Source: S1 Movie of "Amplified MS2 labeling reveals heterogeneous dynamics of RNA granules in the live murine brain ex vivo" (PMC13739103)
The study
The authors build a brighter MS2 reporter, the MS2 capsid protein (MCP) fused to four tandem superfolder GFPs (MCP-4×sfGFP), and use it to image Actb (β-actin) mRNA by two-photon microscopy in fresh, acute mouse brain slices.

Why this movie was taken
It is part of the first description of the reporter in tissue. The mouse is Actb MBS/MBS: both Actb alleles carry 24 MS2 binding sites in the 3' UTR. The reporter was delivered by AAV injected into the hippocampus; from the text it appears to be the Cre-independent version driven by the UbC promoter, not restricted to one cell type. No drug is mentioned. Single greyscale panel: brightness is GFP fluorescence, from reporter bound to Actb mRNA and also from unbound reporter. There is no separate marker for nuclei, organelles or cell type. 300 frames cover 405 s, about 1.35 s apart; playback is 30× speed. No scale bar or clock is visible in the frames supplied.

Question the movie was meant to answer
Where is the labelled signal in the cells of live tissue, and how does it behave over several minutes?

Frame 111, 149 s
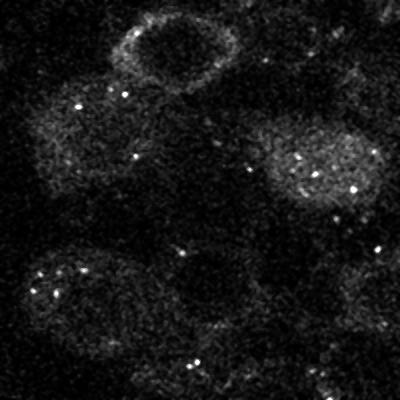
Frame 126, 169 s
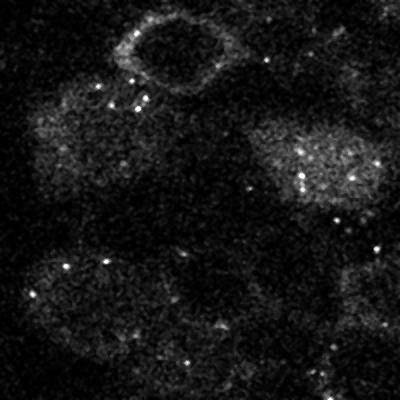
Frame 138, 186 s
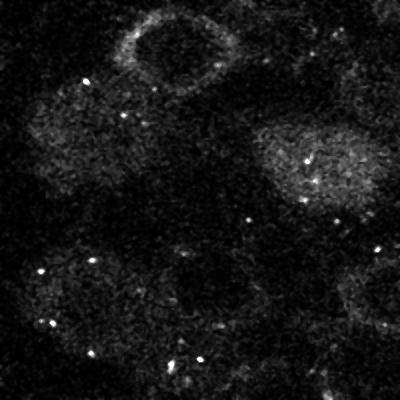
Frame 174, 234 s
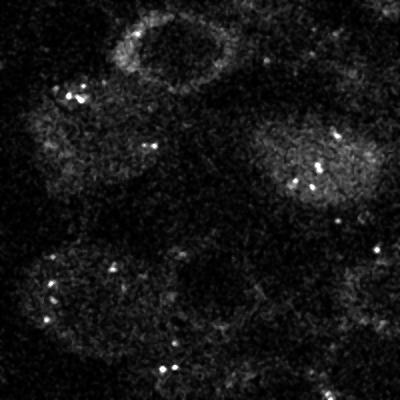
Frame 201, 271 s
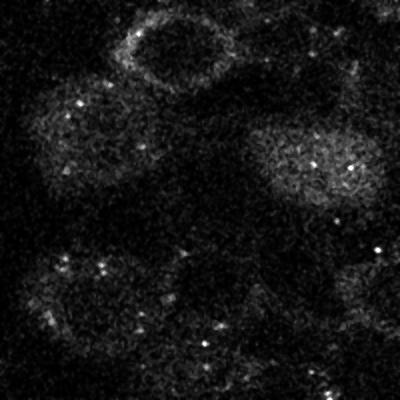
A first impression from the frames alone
One-frame oblique line of signal points from the left pole into the soma. Seen: at 196 s a bright spot sits at the left tip of the soma, and a thin beaded line runs from just inside that tip toward a punctum near the centre, roughly in line with the spot. It is the longest such feature in the sampled frames; shorter tailed or bridged puncta appear at 163, 186 and 265 s. Inference: if each frame averages several scans, this could be one particle making a fast run along a straight track. If each frame is a single scan, a line this long is crossed too quickly for one mRNA, and several particles aligned on a filament or in a narrow channel are likelier. The tapered pole could be the base of a dendrite, crossed quickly and rarely occupied. This is the best candidate for the directed transport the notes failed to find.

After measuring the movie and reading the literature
Chance line-up of RNA spots, not transport
In one of 300 frames a few RNA spots in a mouse brain cell fall into a short slanted line, but the spot it seemed to start from had stayed put for about ten seconds and randomly re-dealt spots line up this well about as often, so the frame gives no evidence of an RNA travelling along a track.

These are neurons in a live mouse brain slice whose Actb mRNA is tagged, so RNA granules show as moving points. At 196 s (frame 146) the first reader saw a bright spot at the left tip of the brightest soma and a thin beaded line running inward, and proposed a fast run or particles on a filament.

First, what could not be done. No figure of the paper could be opened. There is no filament marker and no faster recording of this soma. The line filter is insensitive: it brought only 3% of injected beaded lines up to frame 146's score. So I cannot say that lines are absent elsewhere; I can only ask whether this one needs explaining.

The line is in the pixels, in 1 of 300 frames. Three peaks between x 289 and 306 are joined by raised signal, with a dark gap before the tip spot. It ranks first or second of 300 at 30 px.

It does not need a track. If each bright blob is kept whole and in place but dealt from unrelated frames, 30 of 5,238 synthetic frames are as line-like, or 1.7 per 300. Two measurements go the other way: cutting the soma into tiles makes the line rarer (2 of 5,531; 0 of 900 at two tile sizes), and elongated puncta in this soma favour 30-60 deg (29 of 73), including blobs at the same site in frames 144 and 146. Tiles also break up elongated blobs, so I weigh the whole-blob null more. The angle bias is unexplained.

The tip spot did not run. It is there in 8 of 8 frames from 140 to 147. The inner end lies near a dim particle seen in frames 143-145. Movement between frames shows no clear preferred angle.

One particle drawing the line in a single 512-row scan at 0.74 Hz would need tens of um/s at a plausible pixel size, against about 1 um/s for beta-actin mRNA runs. Frame averaging would weaken this. Four-scan averaging fits the punctum shapes poorly; two-scan averaging is not excluded by shape, though averaged frames gave short-range pairs that real ones lack.

S2 shows more line-like frames than its tile null (13 of 120 at 30 px), at mixed angles; S3 does not (1 of 50). Neither is a demonstrated repeat.

The paper reports random somatic motion and few directed runs, and does not mention this feature. I commit to near-chance alignment, about 80%, for this one event only.

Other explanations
1) One particle on a fast directed run (about 3%). Needs several scans per frame and a departing particle. The tip spot did not leave (8 of 8 frames). Averaging two frames created short-range same-frame pairs that real frames lack. In simulation, 15% (one scan), 8% (two) and 27% (four) of D = 0.68 particles exceed elongation 1.8; measured 4-7%. Four-scan averaging is disfavoured; two-scan is not excluded by shape.
2) Several particles on a filament or in a narrow channel (about 12%). For: same-site, same-axis blobs in frames 144 and 146; 30-60 deg bias of elongated puncta (29 of 73; 23 of 59 counting one per frame). Against: no clear displacement anisotropy; no peak of puncta on the inner path; whole-blob null. No cytoskeletal marker, so it cannot be tested directly.
3) Scan, codec or vibration artefact (about 5%). Against: 0 of 59 immobile-punctum detections strongly elongated; noise and diagonal power symmetric.
4) Dendrite base: the pole is rarely occupied (9 of 300 frames), but its one prolonged visit was stationary; not a quick crossing. Whether it is a dendrite base is untested.

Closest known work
Nearest: PMC13739103 (source, opened): random somatic motion, few directed runs; same conclusion, does not discuss this line. PMC9804286 (opened in passages): cultured hippocampal neurons, dendritic beta-actin mRNA runs at 1.04 um/s; differs in being multi-frame runs in dendrites. PMC10946522 (opened in passages): beta-actin mRNP runs of 1.0-1.1 um/s in dendrites, Levy walk. PMC7466504 (opened in passages): two-photon raster tracking, time on one particle is a small part of the frame. PMC9477413 and PMC9271212 were search hits only, not opened. Nothing is left as new.

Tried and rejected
Filter sensitivity: injected five-bead lines raised the median score only to 2.46; 25% reached 2.6 and 3% reached frame 146's score. So the lack of other clear lines, here or in S2/S3, is not evidence of absence. 
Repeated or spliced frames: no near-zero frame difference. Noise grain: symmetric. Path occupancy: no peak on the inner path; the small peak near the tip is the stationary spot. Displacement axis: none clear. Scan averaging: four-scan disfavoured, two-scan not excluded. First S2 test at 15 px saturated and was replaced. Pixel size for this movie is not given in what I read; 0.08 um/px is stated for the tracking movie only.

